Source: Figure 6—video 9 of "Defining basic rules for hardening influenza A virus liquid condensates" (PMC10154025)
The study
The authors change temperature, component concentration or interaction strength in infected cells and test how this affects viral inclusions, cytosolic condensates containing viral ribonucleoproteins (vRNPs: viral RNA, nucleoprotein NP and polymerase). Nucleozin, a drug that makes NP stick together, is used to strengthen interactions.

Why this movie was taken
It is the condition without nucleozin, for comparison with nucleozin-treated cells. A549 human lung cells were infected with PR8 virus and transfected with fluorescent NP, a proxy for vRNPs. At about 12 h post-infection they received nocodazole, which depolymerises microtubules, for 2 h to reduce inclusion movement, then the vehicle DMSO. A small region in the centre of one inclusion was bleached with a laser. One panel, pseudo-coloured by intensity; the caption lists GFP-NP and cherry-NP, the figure legend mCherry-NP, so the channel shown is unsure. The yellow box is unlabelled, presumably marking the targeted inclusion. 1 s per frame, clock in min:s, 00:00 to 01:59; the exact moment of bleaching is not stated. Scale bar 10 µm.

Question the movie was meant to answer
What happens to the bleached region, and to NP signal within the inclusion, over time?

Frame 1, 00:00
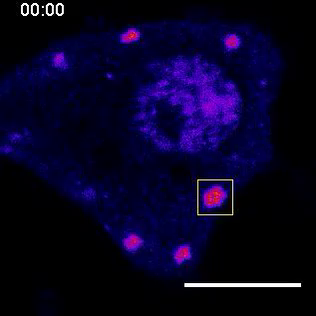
This infected lung cell is assembling influenza genomes, with tagged NP standing in for the vRNPs it coats. From other work, vRNPs are made in the nucleus, exported, and carried on Rab11-positive membranes derived from the recycling endosome. These gather near ER exit sites into viral inclusions, liquid-like condensates without a membrane boundary, thought to be where the eight genome segments meet before packaging.

NP occupies both ends of that route here. It fills the nucleus in a patchy pattern, sparing dark areas that are probably nucleoli, while the cytosol holds only a thin, dilute pool. Most cytosolic NP signal sits in about six compact inclusions, roughly 1 to 2 µm across and mostly near the cell edge, plus fainter small puncta. Their rounded but not perfectly spherical shapes fit condensates that include membranes; with microtubules depolymerised, they should travel and fuse less.

The boxed inclusion is among the largest and most NP-rich, and has no dark centre, so it appears not yet bleached. Bleaching its middle will ask whether vRNPs rearrange internally: mixing would refill the spot while dimming the unbleached rim, whereas exchange with the cytosol would restore the inclusion's total signal. A rigid inclusion would keep the hole.

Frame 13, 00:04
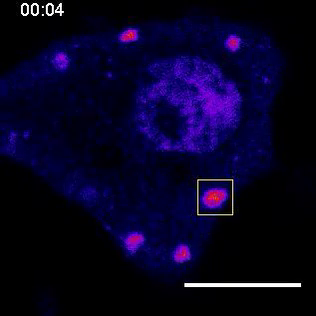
The boxed inclusion still appears unbleached: NP stays concentrated through its middle, with no hole and no drop in signal. These four seconds therefore serve as a baseline for the condensates at rest. All six large inclusions hold their places, shifting by only about 0.1 to 0.3 µm, as expected if nocodazole has removed the microtubule tracks and left mainly local jostling.

Their outlines are less fixed than their positions. The boxed inclusion goes from a tilted oval to a slightly flatter one, and the inclusion at the cell's lower left edge shifts its NP-rich core toward one side, leaving a dimmer tail. Soft, deformable material, perhaps membrane clusters rearranging, would do this, but rotation or a small focus change could look the same. The faint puncta at the left margin rearrange more, probably because small vRNP-carrying vesicles diffuse more freely. Nuclear NP keeps its overall pattern, including the dark, probably nucleolar, area.

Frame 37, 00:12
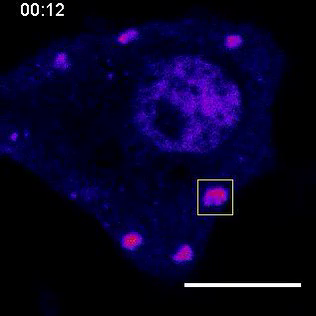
The laser has probably just bleached not one inclusion but two. Between 00:04 and 00:05 the boxed inclusion loses NP in its lower middle, leaving a brighter arch along the upper side, and its total signal falls by about a quarter. In the same second the inclusion at the cell edge above the nucleus loses about 40% of its signal, through its middle and one flank, and keeps only a small NP-rich spot at one end. The other four inclusions and the nucleus show no such step, so a shared change of focus does not explain it.

The boxed gap sits about 0.3 µm off centre and opens toward the lower edge. It refills slowly: by 00:12 only about a quarter to a third of the contrast has gone, and a dim lower side with a notch remains. In the second inclusion the bright spot has begun to extend into the dark part. Unbleached vRNPs are probably mixing inward in both, as expected in a fluid condensate. Neither regains its lost total, so there is no sign yet of resupply from the dilute cytosolic pool.

Untouched inclusions reshape meanwhile, one at the lower left losing its tail and its neighbour becoming more triangular. All keep their places, consistent with lost microtubule tracks.

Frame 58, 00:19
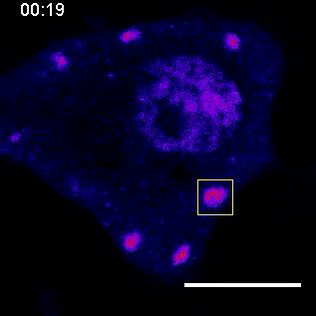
Both bleached inclusions are remixing, but the boxed one is only about halfway there some 15 s after the probable bleach. Its NP-rich upper part spreads downward and the notch shrinks after 00:13, yet at 00:19 the lower margin is still clearly dimmer, with about half of the initial contrast remaining. The dim part stays on the same side throughout, so rotation is not needed to explain the refill. Unbleached vRNPs moving about half a micrometre over tens of seconds would suit weak, reversible contacts, perhaps with their membranes carried along, rather than a rigid aggregate. The inclusion's total signal stays at its post-bleach level and no punctum joins it, so resupply looks small.

The bleached inclusion above the nucleus changes in step: its bright end loses its sharp edge and NP extends across what was the dark middle by 00:19, which supports internal mixing.

Unbleached inclusions also change outline: the triangular one at the cell's lower tip becomes a tilted spindle, and the upper-right one goes from wide to upright. They stay in place and separate. The probable nucleolus still excludes NP.

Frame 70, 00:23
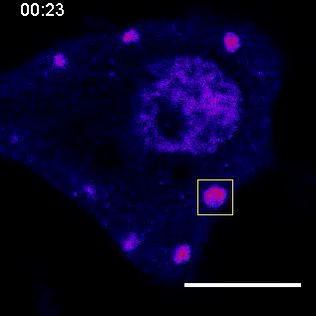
The boxed inclusion goes on remixing: its outline goes from a tilted oval at 00:21 to nearly round by 00:23, with NP across a broad middle, while the bleached lower side stays somewhat dimmer. Rounding would fit a fluid body relaxing under surface tension, but other inclusions keep changing shape both ways, so jostling is as plausible. No punctum visibly joins it and its total stays near the post-bleach level. In the inclusion above the nucleus, bleached in the same second, the NP-rich spot has now moved inward from its end, as mixing would predict.

The inclusion at the cell's lower left edge loses most of its NP signal between 00:22 and 00:23, just as the one at the upper right becomes larger and brighter. Such a fast, opposite change is unlikely to be vRNPs dissolving or being exchanged across the cell. The nuclear NP pattern also changes more than usual in that second, so the cell probably tilted or shifted relative to the focal plane. The same motion could alter the bleached inclusion's brightness.

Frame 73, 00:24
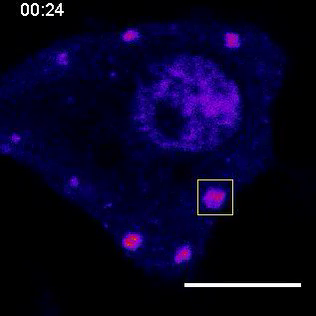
The cell still seems to be shifting in depth, rather than its condensates gaining or losing vRNPs. Within one second the lower-left inclusion regains its NP signal and becomes the most intense in the cell, while the upper-left one dims and the upper-right one shrinks. The nuclear NP pattern changes in the same step more than in any earlier second, as a movement of the whole cell or focal plane would produce.

The boxed inclusion keeps its place with no hole and loses about a quarter of its signal in this second. Its NP-rich core is smaller and sits toward the upper right, leaving a dimmer lower left. This is probably another slice through a condensate whose bleached lower side has not yet fully remixed.

Along the left edge, a diffuse punctum is gone and a compact one lies about 1.5 µm away. This could be one small vRNP-carrying vesicle moving, or two different ones.

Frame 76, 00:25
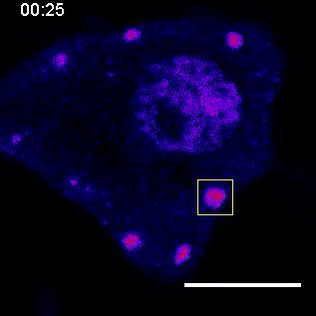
The boxed inclusion shows a fuller cross-section again: in one second its NP-rich core spreads from the upper right across most of a nearly round body, leaving a dimmer margin below. The bleached side has needed about 15 s to lose half its contrast, so vRNPs are unlikely to have remixed this much in one second. The lopsided core at 00:24 was therefore mostly a different slice or a brief rotation, laid over mixing that is still not quite complete.

The rest of the cell supports a small change of depth. The upper-right inclusion rounds up and the lower-left one loses its most intense core, and the nuclear NP patches redistribute in the same step. The boxed inclusion's gain thus need not mean vRNP resupply, and no punctum is seen joining it. All six large inclusions stay within about 0.2 µm of their places, while several faint puncta appear or vanish, probably small vRNP-carrying vesicles crossing the focal plane.

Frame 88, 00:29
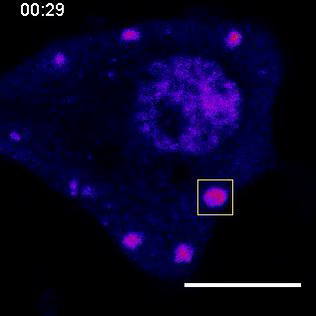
The boxed inclusion has lost most of its bleached gap about 24 s after the probable bleach, as expected if its vRNPs remix rather than being locked in place. About two thirds of the contrast between its lower and upper sides is gone, and NP now fills most of the body with only a slightly dimmer margin. The inclusion above the nucleus, bleached in the same second, has its NP-rich core back in the middle of an even oval by about 00:27 to 00:29. Neither has regained the total signal it lost, so the repair is redistribution of what remained.

The boxed outline goes from nearly round to a flatter oval, about 2 by 1.6 µm, which weakens the surface-tension explanation for the rounding at 00:23; jostling of a soft, membrane-containing condensate fits better. The unbleached spindle at the lower tip also becomes broader and squarer.

Along the lower-left edge, a compact punctum gives way to a close, elongated pair, and its faint neighbour brightens. Small vRNP-carrying vesicles may be meeting or separating, or simply entering focus. No punctum joins the bleached inclusions, and the large inclusions barely move. Nuclear NP patches keep shifting around the persistently dark, probable nucleolus.

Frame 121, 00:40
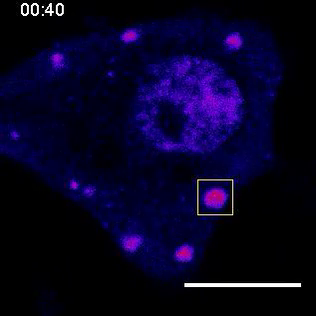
The boxed inclusion finishes remixing in this interval: the last difference between its bleached lower side and its upper side fades into ordinary fluctuation by about 00:36, roughly 30 s after the probable bleach. Its outline stays restless: the flat oval tapers toward its lower side around 00:32 to 00:34, widens by 00:36, and is nearly round by 00:40. Because it passes in and out of roundness, this looks more like a soft condensate being jostled or rotating than steady relaxation under surface tension. Its total NP signal stays at the post-bleach level and no punctum joins, so resupply from outside remains unproven.

Along the lower-left edge, the elongated pair becomes one compact punctum by about 00:32, through merging or one part leaving focus. Its neighbour stays separate, about 1.4 µm away. The large inclusions drift by no more than roughly 0.4 µm and none fuse, consistent with lost microtubule transport.

In the nucleus, small NP-poor pockets shift, but the NP-rich side and the probable nucleolus persist, pointing to a lasting nuclear layout.

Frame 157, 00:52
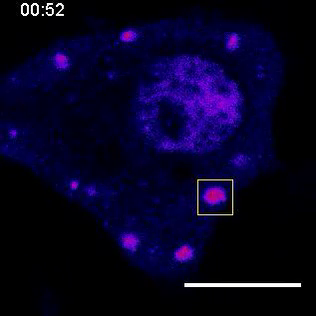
A small, diffuse NP-containing body comes into view between the nucleus and the bleached inclusion, the main change in this interval. It is faint at 00:50, clearer by 00:52, and about 3.7 µm from the bleached inclusion. A weak haze already lay there at 00:40, so a cluster of vRNP-carrying vesicles probably rose or sank into the focal plane; a new condensate growing there is possible but less likely within seconds. It does not contact the bleached inclusion, so it is no source of resupply yet.

The bleached inclusion, about 47 s after the probable bleach, keeps its NP-rich core and no hole returns. It stays roughly round until about 00:50, then is a flatter oval with a small bump on one side by 00:52, again suggesting soft material being jostled or rotated.

The upper-right inclusion dims at 00:42 and recovers by 00:44, too briefly for real loss of vRNPs. The unbleached lower-left inclusion instead fades gradually from about 00:45, losing about a quarter of its compact NP signal by 00:52; it may be drifting out of focus or shedding vRNPs, and no fragment is seen to leave. The large inclusions stay in place and none fuse, while the compact punctum and its dimmer neighbour at the lower-left edge remain separate.

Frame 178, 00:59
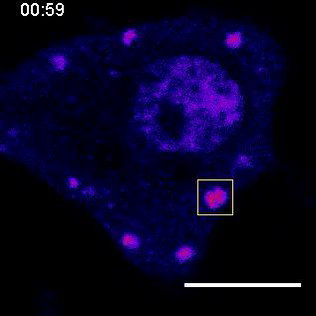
The NP-containing body between the nucleus and the bleached inclusion persists throughout these seven seconds, so it is a lasting structure rather than a brief flicker. It stays diffuse and dim, briefly compacts around 00:58, then spreads again, as a loose cluster of vRNP-carrying vesicles might. It gets no closer to the bleached inclusion, remaining about 4 µm away, so it still supplies no vRNPs there.

About 54 s after the probable bleach, the inclusion's flat oval becomes a tilted, rounder body by 00:58. At 00:59 its NP-rich core looks faintly two-lobed, with a shallow indentation on one side. The lobes appear too suddenly to be the old hole returning; uneven packing of vRNPs and membranes, rotation or noise is likelier.

Other inclusions reshape similarly, whether or not they were bleached: the untouched upper-right one rounds up by 00:53, and the one above the nucleus, which lost signal at 00:05, turns from wide to upright. None fuse or travel far, and the paired puncta at the lower-left edge stay separate. Nuclear NP keeps its broad layout.

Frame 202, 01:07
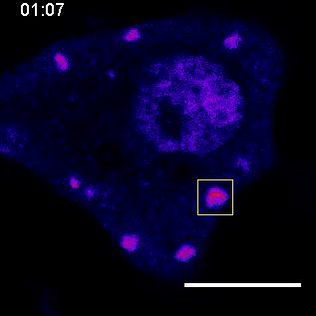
The bleached inclusion stays remixed about a minute after the probable bleach. The two lobes seen at 00:59 give way to one continuous, slightly arched NP-rich core by 01:07, in a body that now tapers to one side. Because that cleft was so short-lived, it was probably uneven packing, rotation or noise rather than a leftover hole. NP signal shows no clear net gain, so internal redistribution still explains the repair better than resupply.

The body between the nucleus and this inclusion fades around 01:00, is compact and bright at 01:05, then is diffuse again by 01:07. A loose cluster of vRNP-carrying vesicles could tighten and spread like this, or cross the focal plane. It remains about 3.6 µm from the inclusion, without contact.

The upper-left inclusion narrows and brightens from about 01:04 while the upper-right one dims, more likely reorientation or depth change than vRNP transfer. At the lower-left edge, the dimmer punctum compacts but stays separate from its partner.

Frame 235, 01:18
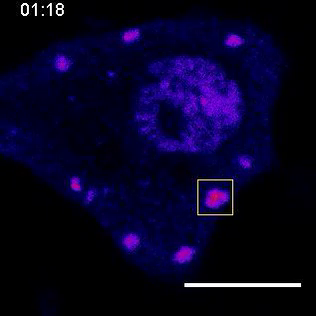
The small body between the nucleus and the bleached inclusion draws its NP into a tighter focus. Diffuse until about 01:08, it is compact by 01:10, most intense near 01:12, and still compact though dimmer at 01:18. Because this lasts about eight seconds, longer than its flicker around 01:05, vRNP-carrying vesicles are probably clustering more closely, perhaps as a small inclusion; slow drift into focus could look the same. It stays separate, now about 4 µm from the bleached inclusion, so it feeds no vRNPs into it.

About 73 s after the probable bleach, that inclusion's arched core has become a filled one in a tilted oval, with dimmer material on one flank. No hole returns and no clear net gain appears, so remixing holds.

The upper-left inclusion rounds up again and dims, reversing its narrowing and favouring reorientation or depth change over vRNP transfer. At the lower-left edge, both puncta elongate without merging. Nuclear NP keeps its layout around the probable nucleolus.

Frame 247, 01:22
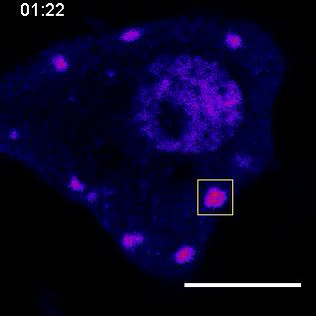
The small body between the nucleus and the bleached inclusion loses its tight NP focus, so the compaction from about 01:10 was not a lasting step toward a stable inclusion, as I had suggested it might be. It stays compact to about 01:20, spreads by 01:21 and is a faint haze at 01:22. A loosely held cluster of vRNP-carrying vesicles could disperse this way, but sinking out of focus would look the same. It remains about 4 µm from the bleached inclusion, so its lost signal was not delivered there by fusion.

About 77 s after the probable bleach, that inclusion draws in its dimmer flank and becomes rounder by about 01:20, with NP concentrated broadly through it and no hole. Jostling or rotation still explains this best, since unbleached inclusions also reshape: the lower-left one extends a short side lobe by 01:22.

A compact punctum re-emerges at the left edge, at the place where one had dimmed around 00:56. Its return to the same spot suggests a tethered vesicle cluster coming back into focus or tightening, rather than a new one forming. Nuclear NP-poor pockets shift around the persistent probable nucleolus.

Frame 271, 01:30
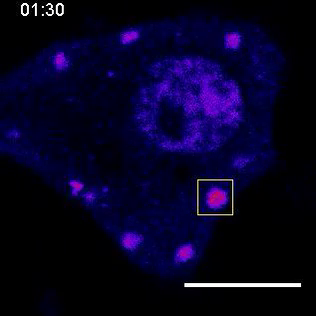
The bleached inclusion keeps its vRNPs remixed about 85 s after the probable bleach: its NP-rich core stays broad and near the middle of a roughly round body, with no hole and no clear net gain in signal. It shifts by only about 0.2 µm, and nothing joins it.

The small body between the nucleus and this inclusion draws its NP together again around 01:26 to 01:28, then becomes a dim, stretched patch by 01:30. Its fading at 01:22 was therefore not lasting dispersal. Repeated tightening and spreading suits loosely tethered vRNP-carrying vesicles, though bobbing through the focal plane remains possible. It stays nearly 4 µm from the inclusion.

The lower-left inclusion loses its side lobe by about 01:27 and is rounder and less intense by 01:30, without shedding a visible fragment, so the lobe was probably retracted or rotated out of view. At the nearby cell edge, the brighter punctum becomes forked but remains separate from its neighbour, perhaps because its vesicles are rearranging.

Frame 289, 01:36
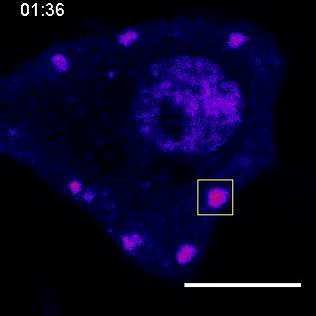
The small body between the nucleus and the bleached inclusion loses its NP focus again: it is briefly compact at 01:32, fades at 01:33 and is only a haze from about 01:34. This second loss suits a loose vesicle cluster or one drifting out of focus, and argues against steady growth into an inclusion. It stays nearly 4 µm from the bleached inclusion, so its vRNPs are not delivered there by fusion.

About 91 s after the probable bleach, that inclusion still holds NP across a broad core, with small outline changes, no returning hole and no clear net gain.

The unbleached lower-left inclusion becomes notched and two-lobed by 01:36, while the upper-right one stretches to one side. Notches can therefore arise without a laser, through soft material rearranging or rotating, so shape alone is weak evidence of bleaching. The forked punctum at the lower-left edge becomes compact without joining its neighbour, about 1.5 µm away. Nuclear NP keeps its broad layout.

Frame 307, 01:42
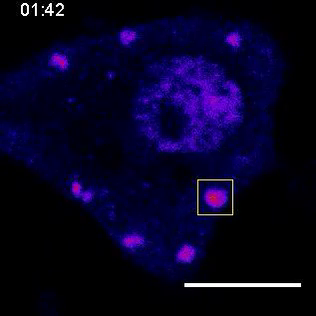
Two small NP puncta at the lower-left edge draw closer while staying distinct: their spacing falls from about 1.5 µm to about 1.2 µm by 01:40 and holds there. Without microtubule tracks, such a short approach probably reflects local diffusion or jostling of vRNP-carrying vesicles, and a dimmer gap still separates them at 01:42, so this is not yet fusion.

About 97 s after the probable bleach, the boxed inclusion goes from slightly angular to a rounder oval by 01:42. Its NP-rich core sits a little to one side, but no hole returns, nothing joins it, and NP shows no clear net gain, so internal remixing still explains the repair best.

The lower-left inclusion closes its notch by about 01:39 and becomes a flat, continuous oval. The upper-right one is briefly two-lobed at 01:41, then compact. Such reversible changes fit soft material or rotation, not division. The body near the nucleus remains a haze, about 4 µm from the bleached inclusion.

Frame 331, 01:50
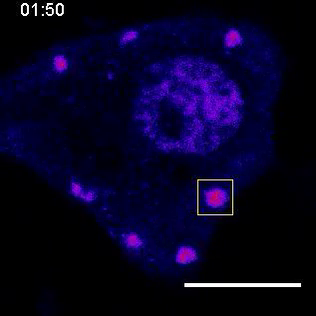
The two puncta at the lower-left edge now look linked: by 01:50 both have elongated and faint NP signal spans the gap that separated them at 01:42. Their centres remain about 1.2 to 1.3 µm apart, so the vRNP-carrying vesicles may be touching or tethered, but they have not merged into one body. Blurred, overlapping edges could also give this bridge.

About 105 s after the probable bleach, the boxed inclusion stays roughly round, and its off-centre NP core becomes more central. No hole returns, nothing joins it, and NP shows no clear net gain, so the remixed state holds.

The lower-left inclusion contracts from a flat oval to a smaller, dim body by about 01:47, then is compact and brighter by 01:50. The one above the nucleus, bleached at 00:05, thins and stays dim throughout this interval as the upper-right one enlarges. Because this lasts for seconds rather than one, the cell has probably tilted or settled slightly in depth; vRNP exchange between them is less likely, with no punctum passing. The haze near the nucleus nearly disappears without reaching the bleached inclusion.

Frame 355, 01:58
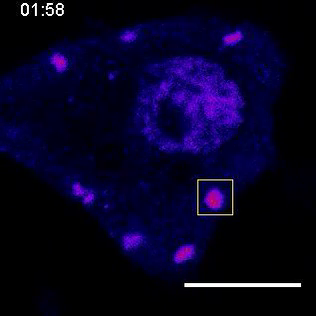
The bleached inclusion remains a soft, remixed condensate: about 113 s after the probable bleach, NP still fills a broad core with no hole. Its body narrows from roughly round to an upright oval, about 1.5 by 1.8 µm. NP looks more concentrated there, but nothing joins the inclusion and its total signal is, if anything, a little below the level just after the bleach, so compaction or a new orientation is likelier than vRNP resupply. Overall, the repair, about half done in 15 s and complete by roughly 30 s, fits internal mixing through weak, reversible contacts. The second inclusion bleached in the same second evened out too, which makes rotation or focus drift a less likely cause.

The paired puncta at the lower-left edge sit slightly closer, about 1.1 to 1.2 µm apart. A dim gap is visible again at 01:54, and by 01:58 they touch but remain two bodies, so the link at 01:50 was not the start of rapid fusion.

Unbleached inclusions also reshape in place: the upper-right one becomes a tilted rod, while the lower-left one broadens and dims. Nuclear NP keeps its rich side and the dark, probable nucleolus.

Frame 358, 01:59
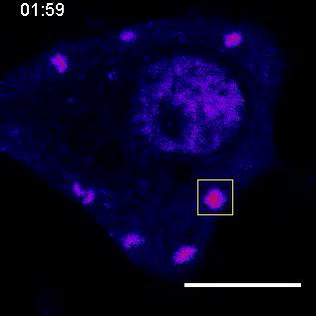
The bleached inclusion ends about 114 s after the probable bleach still remixed, with NP concentrated through its middle and no hole. In one second its upright oval widens to a nearly round body about 1.8 µm across, so the narrowing I noted at 01:58 was not lasting compaction. Brief deformation or rotation of a soft condensate fits better, and nothing joins it to resupply vRNPs.

Unbleached inclusions change just as fast: the upper-right rod shortens into a rounder body, and the one at the lower tip lengthens slightly. With opposite changes in the same second, local jostling or a small depth shift is likelier than shared relaxation under surface tension. The paired puncta at the lower-left edge remain two touching bodies, so no fusion is seen by the end.

Nuclear NP-poor pockets shift slightly around the persistent, probable nucleolus.

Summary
This infected lung cell holds NP, the proxy for vRNPs, in a patchy nuclear pool, a thin cytosolic pool and six large inclusions. From other work, vRNPs leave the nucleus, travel on Rab11-positive membranes and gather in these condensates, where genome segments probably meet. Between 00:04 and 00:05 two inclusions lost NP signal at once, probably both bleached: the boxed one lost about a quarter of its total, from its lower middle, and the one above the nucleus about 40%. In both, the remaining NP spread into the dark part. The boxed gap was about half closed by 00:19 and gone by about 00:36; the other inclusion looked even by 00:22 to 00:29. Neither regained its lost total, and no lasting hole returned by 01:59. A whole-cell shift, probably in depth, at 00:23 to 00:24 changed several inclusions for a second. All six changed outline but drifted little and never fused, consistent with lost microtubule tracks; in other work nocodazole also greatly reduced fusion and fission and left inclusions near the plasma membrane (PMC6456594). More slowly, the unbleached lower-left inclusion lost about a third of its signal while the upper-left one and a punctum at the lower-left edge brightened.

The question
The bleached region refills from within the inclusion. The contrast between its bleached and unbleached sides decays with a half-time of about 14 s, while total NP stays at the post-bleach level and ends slightly lower, with nothing seen joining. This fits internal mixing in a fluid condensate with little net resupply over two minutes. The gap stayed on one side as it faded, and a second inclusion bleached in the same second also evened out, so rotation or focus drift is an unlikely sole cause, although unbleached inclusions do notch and close (01:36 to 01:39). The companion nucleozin movie, also bleached at 00:05, keeps a dark centre with little change to about 00:40 and still faint at the end, which shows what a stiffer inclusion looks like. Speed varies even without the drug: in another movie of the study, with nocodazole but no nucleozin, a bleached hole was still visible about 45 s later. Earlier work bleaching whole inclusions found variable exchange with the surroundings, sometimes fast and complete (PMC6456594); why the total stays low here, perhaps because microtubules are gone, is a guess. Two inclusions read from a pseudo-coloured display give only an approximate rate.

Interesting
1. Unbleached inclusions repeatedly change shape without settling into spheres. They may be soft vRNP and membrane clusters pushed by the cytoskeleton, rather than simple droplets. I am confident of the outline changes but less so of the cause, since rotation or focus shifts mimic them. Fast volumetric imaging with a Rab11 marker, with and without actin inhibition or ATP depletion, would test this.

2. Two puncta at the lower-left edge approach from about 1.5 to 1.1 or 1.2 µm between 01:36 and 01:58, and touch without merging by 01:59; the larger one had brightened for over a minute. Tethering may precede slow fusion, or they may overlap at different depths. Confidence is moderate for the approach and low for contact. Longer super-resolution imaging or correlative electron microscopy could decide.

3. The bleached inclusions redistribute NP inside but do not regain it. Either vRNPs rarely cross the inclusion boundary without microtubule transport, or the dilute pool is too small to refill them in two minutes. The lack of net gain is clear, its cause a guess. Bleaching whole inclusions with and without nocodazole would separate these.

